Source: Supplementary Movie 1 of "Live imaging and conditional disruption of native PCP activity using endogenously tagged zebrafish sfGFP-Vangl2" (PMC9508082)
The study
The authors used CRISPR/Cas9 to add superfolder GFP to the N-terminus of the zebrafish's own Vangl2, a membrane protein of the planar cell polarity (PCP) pathway, so that the native protein can be followed in living embryos.

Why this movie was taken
To follow Vangl2 over time in individual neuroepithelial cells of the developing spinal cord. Cells from sfGFP-Vangl2 donor embryos were transplanted into wild-type hosts, so scattered donor cells glow among unlabelled host cells, which appear dark. The embryo is at the 11-somite stage. Single panel, one channel in greyscale: brighter means more sfGFP-Vangl2. Each frame is a maximum intensity projection through 15.6 µm of confocal planes, dorsal plane, anterior to the left. The printed clock runs from 0 to about 17 min 15 s. Scale bar 5 µm. White arrowheads were added by the authors. The printed text is part of the file, not the specimen.

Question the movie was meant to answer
Where in each cell is Vangl2 found, and does its distribution change or stay the same over time?

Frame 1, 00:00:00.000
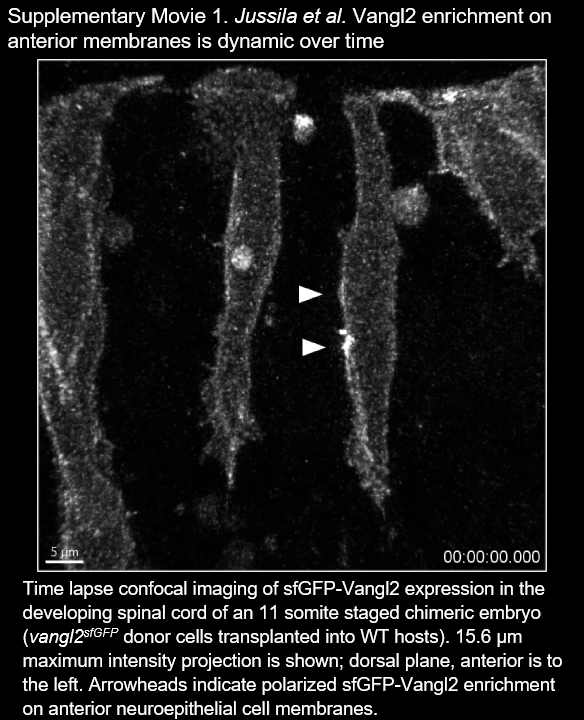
The spinal cord's neuroepithelial cells are long and thin, stretching across the neural primordium perpendicular to the body axis, so each has an anterior and a posterior face against its neighbours. Their broad ends probably anchor at the basal, lateral margin. Their tapered, filopodia-bearing ends lie 55 to 60 µm away, probably at or past the midline, where spinal cord cells from the two sides interdigitate at this stage (PMC7774892). Vangl2 is a four-pass membrane protein of the PCP pathway. In other polarized epithelia, Vangl and Prickle gather on one face of a cell while Frizzled and Dishevelled gather on the opposing face, linked across the junction by Celsr, which gives the tissue a shared sense of direction. Because the hosts are unlabelled, signal at a donor-host contact belongs to the donor cell alone, and the movie can test whether its enrichment is fixed or remodelled.

At the start, Vangl2 is already asymmetric in the arrowheaded cell. Its anterior membrane carries a modest streak and a much brighter, clustered patch that continues as a trail toward the tapered end, whereas its posterior membrane is dimmer and more even. The enrichment is therefore patchy, not a uniform coat. The donor cell anterior to it outlines both faces more weakly, with only a slight anterior streak. Its bright round body, about 3 µm across, could be an internal compartment or overlying debris, since the projection merges depths. A larger round body, about 5 µm across, touches the arrowheaded cell's posterior face and is probably a fragment of a donor cell.

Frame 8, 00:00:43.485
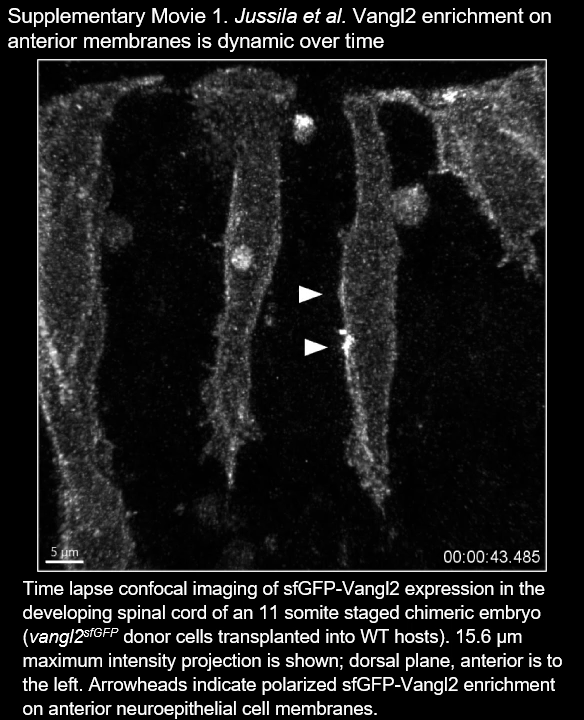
Vangl2 shows no redistribution over these 43 seconds. The arrowheaded cell keeps its bright anterior cluster, the weaker streak beside it toward the basal end and the trail toward the tapered tip, while its posterior membrane stays dim. The fine protrusions at the tips of both slender donor cells also keep their shape.

This cannot yet be read as stable anchoring of Vangl2. Even the background speckle looks unchanged as the clock advances, so the same image stack is probably being shown repeatedly. Living filopodia and membrane puncta would normally shift at least slightly in this time. Whether the anterior cluster is a long-lived PCP complex held by contact with the neighbouring host cell, or a pool that is constantly delivered and removed, therefore remains open.

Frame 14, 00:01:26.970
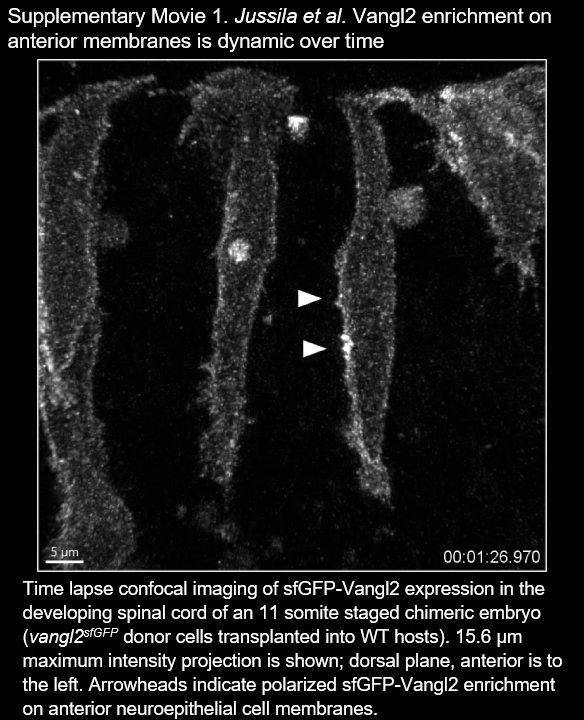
Vangl2 stays enriched on the anterior face of the arrowheaded cell, but its pattern within that face has changed. The bright cluster persists as a tighter group of puncta without the small separate spot beside it, the weaker streak toward the basal end is now more broken and beaded, and the trail toward the tip remains. The posterior membrane stays dim. Polarity therefore outlasts the arrangement of individual puncta, as expected if complexes exchange or shift within a stable anterior domain; turnover itself is not shown. The donor cell behind it also shows brighter clusters along its anterior margin.

The cells themselves are motile: the bright terminal spike of the anterior neighbour has dwindled to a faint strand, the arrowheaded cell's tip is slightly shorter, and the anterior neighbour has a curved process at its broad end. A small focal shift could contribute.

All of this arrives in one step, by about 52 s, and then nothing changes, supporting the earlier suspicion of repeated stacks; speeds cannot be read here.

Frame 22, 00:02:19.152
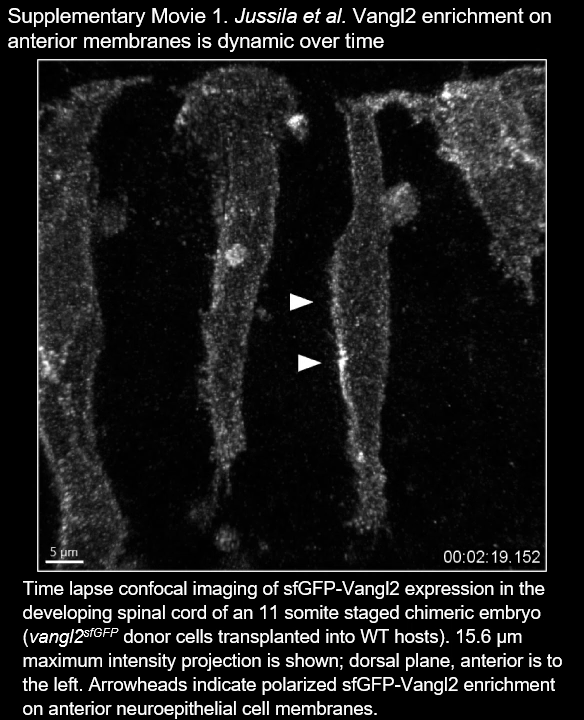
Vangl2 is being rearranged within the anterior membrane of the arrowheaded cell without losing its side. The compact cluster first becomes a longer, jagged patch while the streak toward the basal end fills in. By the current frame the patch is a thinner line running toward the tip, with a separate bright spot near the tip, and the basal streak is softer. The posterior membrane stays dim. Puncta probably spread or merge along the face, or are delivered and removed there; folding of the membrane could also change their brightness in projection.

The cells are reshaping too. The arrowheaded cell's basal stalk narrows beside a fuller middle and its tip becomes broad and blunt, while the neighbour anterior to it extends fine processes at its tip again, so the earlier shortening was not permanent.

Changes arrive in two steps, by about 1:36 and 2:19. With the earlier one, this suggests a new stack roughly every 45 s, so each rearrangement happens somewhere within such an interval.

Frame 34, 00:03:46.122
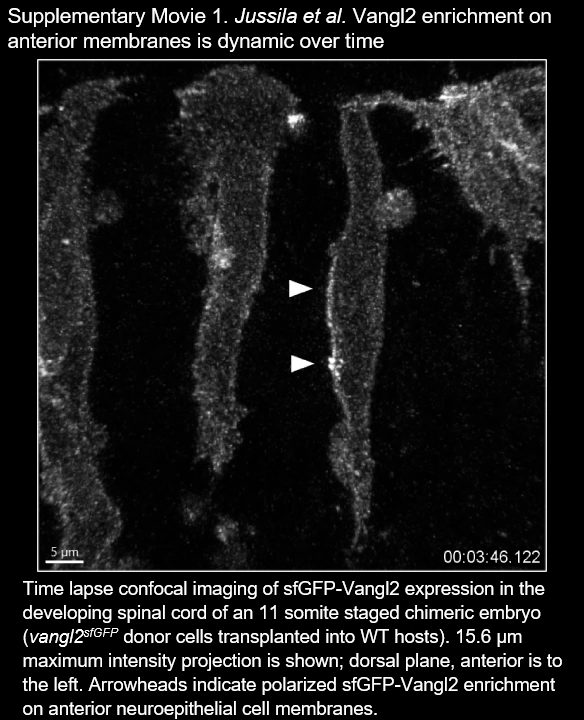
Vangl2 is shifting its balance along the anterior face of the arrowheaded cell while staying on that side. By about 3:02 the streak toward the basal end has brightened and the cluster and trail toward the tip have broken into beads. By 3:46 the streak is a sharp, nearly continuous line, the cluster is a compact group of puncta, and the trail has thinned, with the separate spot near the tip no longer distinct. The posterior membrane stays dim. Lateral movement, or local delivery and endocytosis, could each do this; so could a membrane turning edge-on, which would sharpen the line in projection.

The tip reshapes too: a rounded bulge with no strong Vangl2 appears on its anterior side, and a thin process extends beyond it. The anterior neighbour puts out a rounded flap on its anterior side by 3:02 and keeps it at 3:46, but its fine posterior protrusions at 3:02 are gone by then. The posterior donor cell grows a process away from its basal end. Vangl2 polarity therefore persists through active protrusion, and the two steps fit an interval of about 45 s.

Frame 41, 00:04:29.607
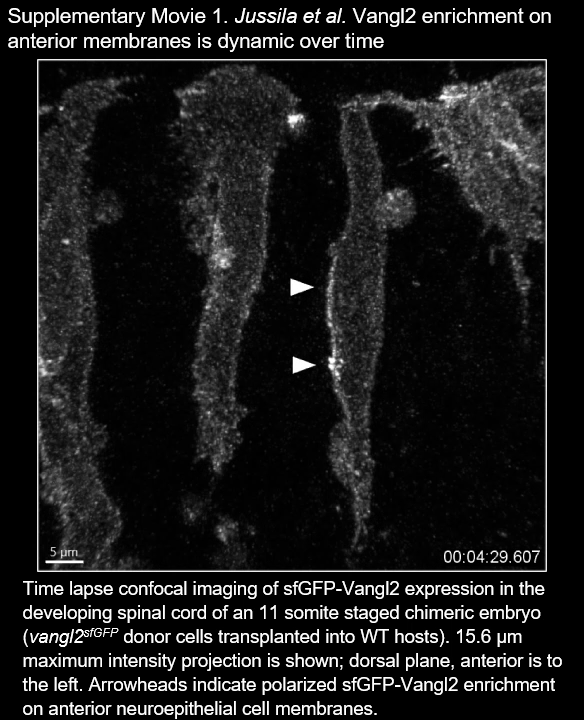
Vangl2 remains concentrated on the anterior face of the arrowheaded cell, but these 43 seconds provide no new evidence that it is held in place. The basal streak, compact cluster, thin trail and dim posterior membrane all match the previous frame. So do the bulge and forked process at the tip, and even the background speckle. Living protrusions that reshaped at every earlier step would hardly freeze this completely, so the same stack is still being shown, and only the drawn arrowheads have shifted.

All the steps so far, plus this hold, fit an interval near 45 s, with the next stack due just after this frame. The earlier remodelling therefore belongs between successive stacks. Lateral movement, local delivery or removal, and membrane tilt all remain possible causes, because none can be followed within a single stack.

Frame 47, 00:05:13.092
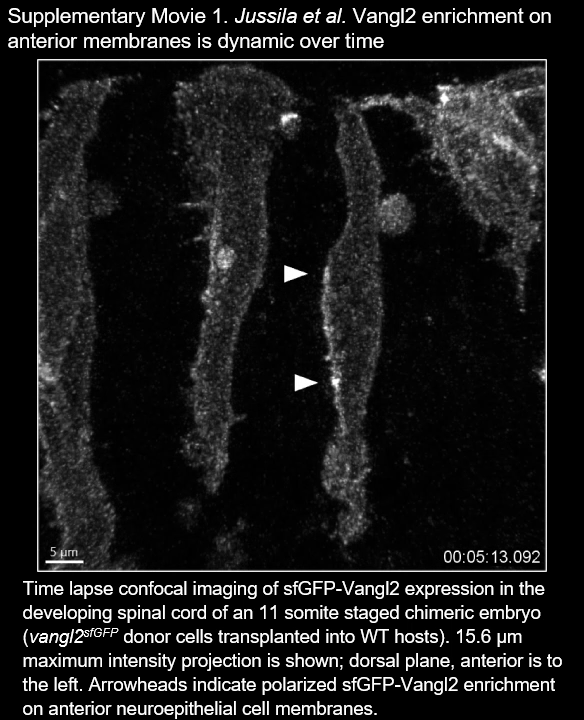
Vangl2 spreads out along the anterior face of the arrowheaded cell without crossing to the dim posterior face. The nearly continuous basal streak is now bright mainly at its basal end and beaded beyond it. The cluster has become one strong spot about 2 µm closer to the tip, with a trail running on to the neck. The domain could lengthen as puncta slide, as the membrane stretches with the bulging cell body, or as one cluster disperses while another assembles; two snapshots cannot tell these apart.

The tip is remodelling at the same time. Its anterior bulge has grown into a swollen, blunt end beyond a narrow neck, and the forked process is gone. The anterior neighbour shows fine anterior protrusions, a posterior spike and a small bulge at its own tip, with puncta along its anterior margin. Its swelling, like the arrowheaded cell's, lacks a strong Vangl2 patch, so protrusion does not require local enrichment here.

Everything arrives by 4:38 and then holds, as the roughly 45 s interval predicted.

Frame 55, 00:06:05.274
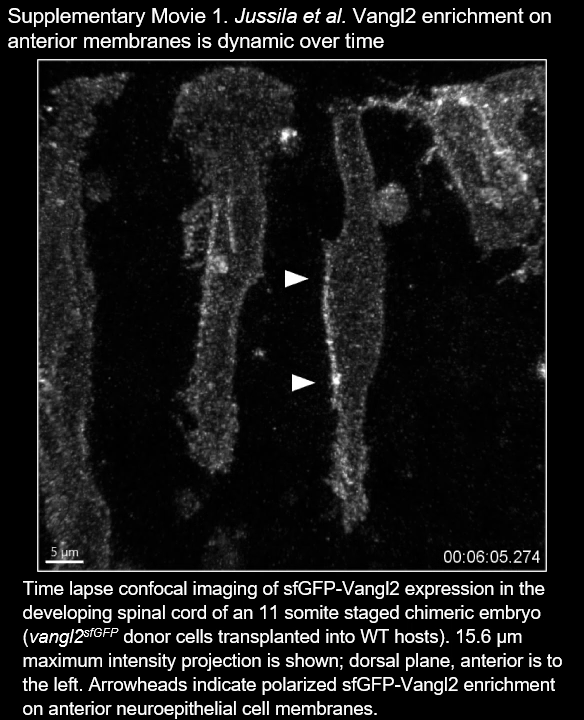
Vangl2 reorganises twice along the anterior face of the arrowheaded cell, and the posterior face stays dim. By 5:21 the basal streak and the spot nearer the tip are joined by a nearly continuous bright line; by 6:05 that line is thinner and more beaded, with a compact cluster still near its tip end. Puncta may merge and separate within a stable anterior domain, though local turnover or membrane tilt could look the same.

The membrane deforms around this domain: by 6:05 its basal end coincides with a sharp shoulder, perhaps where contact with the host neighbour holds the membrane.

Protrusion is faster than any loss of polarity. The tip splays a branched anterior process and a thin extension by 5:21, and both are gone by 6:05. The posterior donor cell's long process is also replaced by a blunter end. The anterior neighbour carries a small rounded anterior flap by 5:21, which is broader and ruffled by 6:05, when its tip is also rounder. Bright lines appear inside this neighbour at the same time; they are probably folded membrane, or edges of overlapping donor membranes merged in the projection.

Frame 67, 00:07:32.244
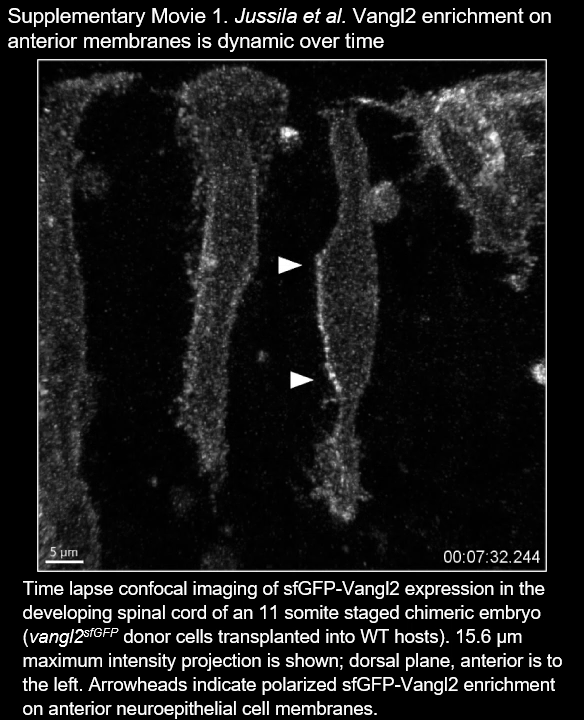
Vangl2 passes from beads back to a nearly continuous line, always on the anterior face of the arrowheaded cell. By 6:48 the basal part is a softer streak and the part toward the tip is separate puncta ending in a bright spot. By 7:32 the line runs almost unbroken from the shoulder to the neck, and that spot no longer stands out, but a short Vangl2-positive wisp projects anteriorly from the neck. The posterior face stays dim. Beading and rejoining have now recurred, so puncta probably regroup repeatedly inside a lasting domain, though membrane tilt could contribute.

The sharp shoulder rounds off by 6:48 and is angular again by 7:32 while Vangl2 persists beside it, so it is less likely to be a fixed anchor than I suggested.

Beyond the domain, the tip sends out an anterior process, then becomes a swollen, ruffled end beyond a tighter neck, speckled but without a comparable Vangl2 line. The anterior neighbour's flap is still ragged at 6:48 and mostly withdrawn by 7:32, when its remaining internal line is also gone, which fits transient membrane folds.

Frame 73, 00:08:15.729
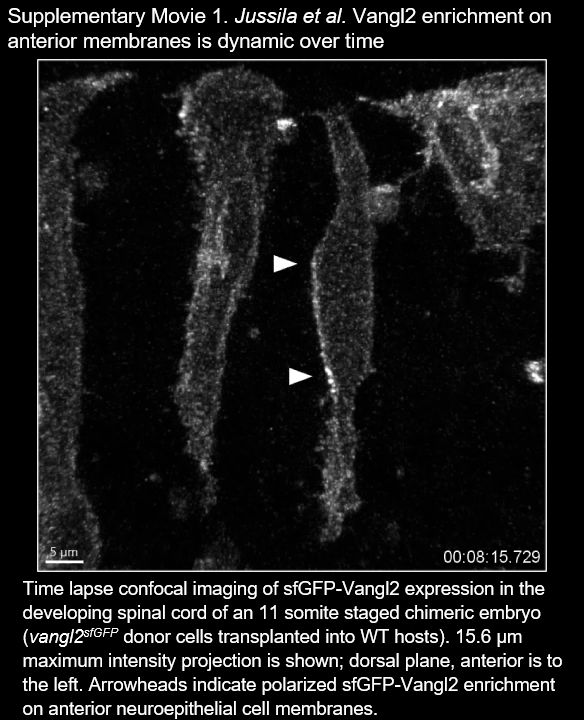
Vangl2 again stays on the anterior face of the arrowheaded cell while its balance within that face changes. The nearly unbroken line becomes softer and smoother toward the basal end, and a compact row of bright puncta stands out near the tip end of the domain. The posterior face remains dim. Renewed clustering fits puncta regrouping inside a lasting domain, though a tilted membrane could soften the basal part in projection.

The cell changes shape around the domain: the shoulder rounds, the tight neck widens, and the swollen, ruffled tip becomes a longer, slimmer process. Cytoplasm has probably shifted between tip and neck as cortical tension changed.

The posterior donor cell now shows a distinct thin process reaching the round body beside the arrowheaded cell; only a faint dotted trace was visible before. The anterior neighbour gains a bright patch at its anterior basal corner, and internal lines reappear, again suggesting transient folds. All this arrives in one step, at 8:15.

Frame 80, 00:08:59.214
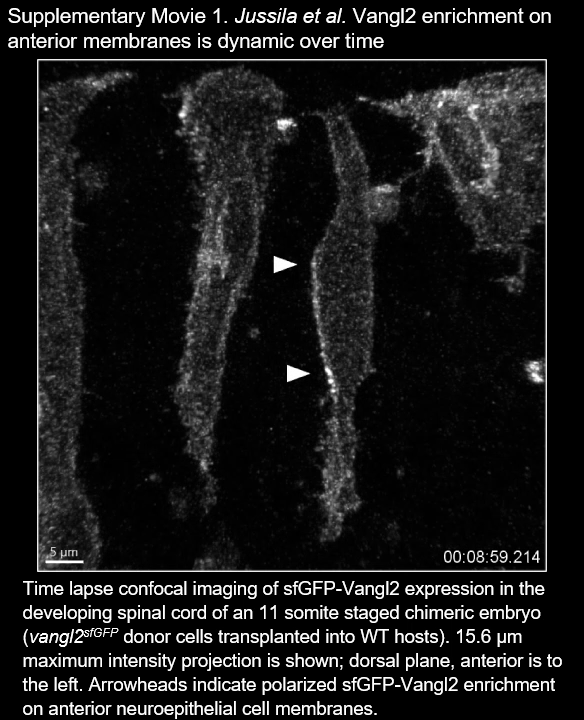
The arrowheaded cell shows no measurable redistribution of Vangl2 in this interval, and this does not show that the anterior domain was stable. The row of puncta near its tip end, the softer basal line, the slim process and even the background speckle are all unchanged. A tip that reshaped at every earlier step would hardly freeze this completely, so the same stack is almost certainly still being shown, which again fits an interval close to 45 s.

What this stack does show is where polarity ends. Vangl2 forms a sharp anterior line along the cell's middle, but beyond the neck it becomes scattered speckle across the width of the process, with no clearly favoured side. Sustained contact with a neighbour probably stabilises PCP complexes along the cell body, while the mobile tip may change contacts too quickly to build them. Folded tip membrane or vesicles merged in the projection could also hide a smaller asymmetry there.

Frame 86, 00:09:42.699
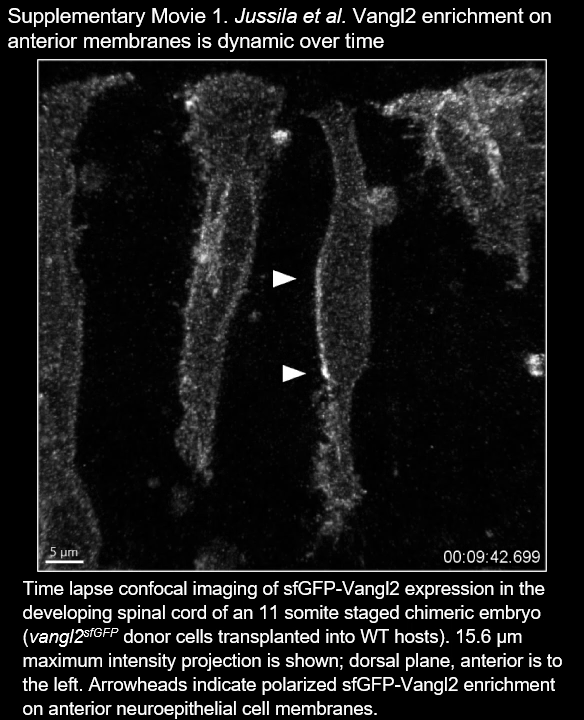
Vangl2 re-forms a nearly continuous line along the anterior face of the arrowheaded cell, while the posterior face stays dim. The soft basal part has sharpened and brightened, and the row of puncta has drawn together into one bright end that stops at the neck. Puncta probably regrouped again within the lasting domain, although the smoother shoulder could also have turned the membrane more edge-on.

Beyond the neck the process has become broader and ragged with fine projections, still speckled across its width. That supports a polarity boundary near the neck in a second, differently shaped stack.

The posterior donor cell has withdrawn its thin process from the round body, which remains beside the arrowheaded cell, so that contact was brief and does not hold the body there. The anterior neighbour's tip shortens and bulges anteriorly, and its internal lines brighten, probably as membrane folds.

All of this arrives by 9:07 and then holds.

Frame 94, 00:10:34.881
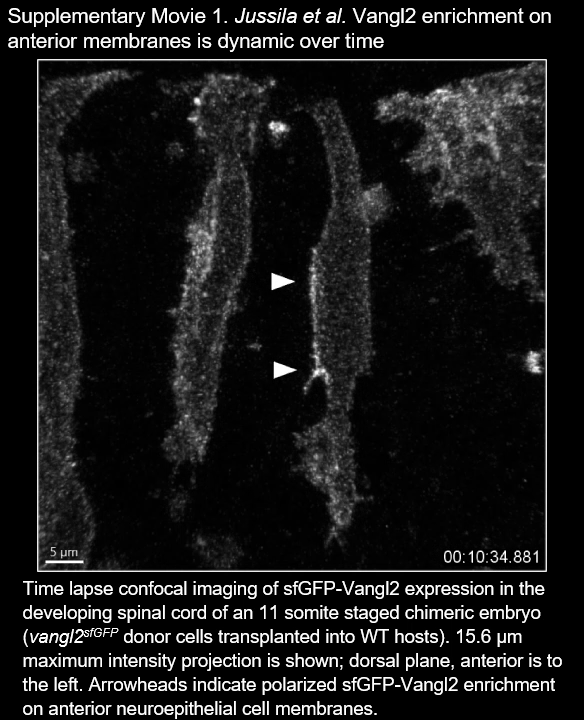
Vangl2 now marks a thin protrusion at the tip end of the arrowheaded cell's anterior domain. By 9:51 the smooth line has become straighter and beaded, and its compact end has splayed into a few puncta from which a faint strand about 4 µm long already projects. By 10:34 that strand has become a bright hook of 3 to 4 µm, separated by a dark gap from the membrane of the neck. The posterior face stays dim.

The hook may be a retraction fibre: the neck membrane draws back while a Vangl2-rich spot stays attached to a host neighbour. A filopodium growing from the domain could look the same; in zebrafish facial motor neurons, Vangl2 is transiently enriched at the tips of filopodia about to retract (PMC4798406). A shorter wisp already projected at the neck at 7:32, so this may be a site of repeated protrusion. Protrusions can therefore carry strong Vangl2, although earlier swellings lacked it, and the polarity boundary at the neck is less strict than I suggested.

The shoulder sharpens again at the domain's basal end. Beyond the neck, the speckled tip bulges anteriorly and ends in a fine fork. The posterior donor cell loses its distinct internal lines and becomes jagged, while the anterior neighbour narrows next to its broad basal end.

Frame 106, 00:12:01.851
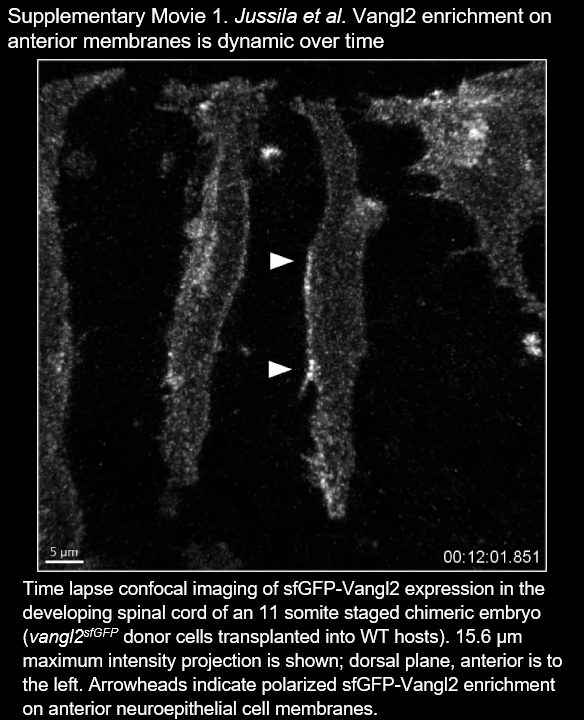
The Vangl2-rich hook dwindles while clusters re-form beside it along the anterior face of the arrowheaded cell, and the posterior face stays dim. By 11:18 the hook persists, still about 4 µm long but thinner and fainter, while the line brightens near the shoulder. By 12:01 only a spike fading toward its tip remains beside a compact group of puncta, the gap at the neck has largely closed, and the line is split into a bright basal streak and weaker beads. The hook was therefore a short-lived extension of the domain. Its Vangl2 may have returned as the membrane shortened, or been removed locally. Its shrinkage fits either a filopodium or a retraction fibre.

The tip loses its anterior bulge by 11:18, and at the same step Vangl2 becomes brighter along the anterior side of the process than along its posterior side, about twofold near the tip. At 12:01 this bias remains, with bright puncta and fine projections on that side. The process beyond the neck is therefore not always unpolarized, although folded membrane could add brightness there.

The donor neighbours remodel too: the posterior cell extends anterior spikes and gains a bright internal patch, while the anterior one sends fine processes from its broad end and gains an anterior cluster.

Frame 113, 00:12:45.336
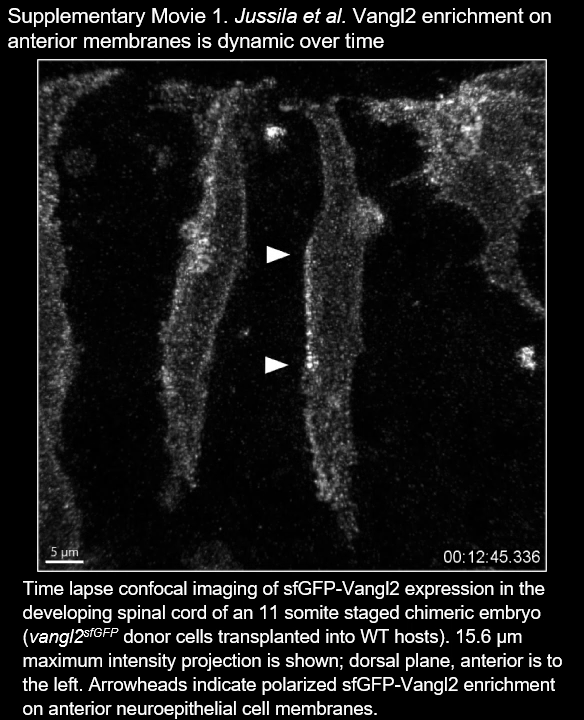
Vangl2 evens out into a beaded line along the anterior face of the arrowheaded cell, while the posterior face stays dim. The gap between the bright basal streak and the cluster near the neck fills with small puncta, and the spike left from the hook disappears. Puncta have probably spread along the domain as that protrusion was absorbed, though local delivery or removal and membrane tilt could contribute. The hook thus came and went without moving the domain to another face.

Beyond the neck, the ragged anterior projections smooth out and a dim, thin process extends roughly 4 µm further from the basal end. The strong anterior puncta there give way to weaker speckle, but the anterior side stays about 1.5 times brighter than the posterior side, as it has been since 11:18. Polarity of the process is therefore weaker than the cell body's, yet outlasts this reshaping.

The posterior donor cell replaces its anterior spikes with a different fine process, and the anterior neighbour's elongated internal patch tightens into a cluster at its anterior margin. All this arrives in one step, at 12:45.

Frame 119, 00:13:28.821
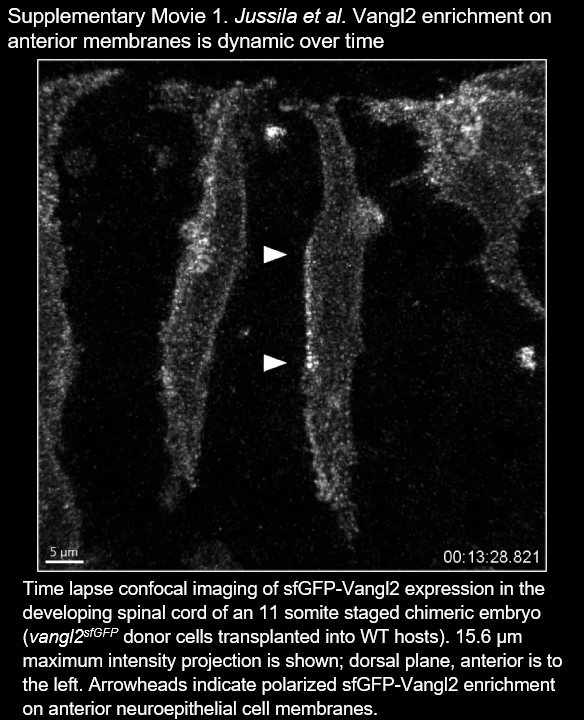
Vangl2 shows no redistribution in the arrowheaded cell over these 43 seconds, and this again cannot be taken as stable anchoring. The beaded anterior line, the thin process at the tip and the donor neighbours' fine protrusions are all unchanged, down to the background speckle. The same stack is still being shown, with the next due about now.

The held stack does show how the anterior domain is built. Small, separate puncta run for 16 to 17 µm from the shoulder toward the neck, becoming larger and brighter at the neck end, while the posterior membrane opposite carries only weak, even signal. In the fly wing, core PCP proteins gather into puncta of this kind at cell contacts, where they are asymmetric between neighbours (PMC3094756), so the line is probably a row of such clusters rather than a uniform coat. The bright, rounded mass against the posterior side is the same body that has touched this cell since the start, now partly overlapping it. It is diffuse and lacks a matching line, so it is more likely an attached donor-cell fragment than a second polarized domain.

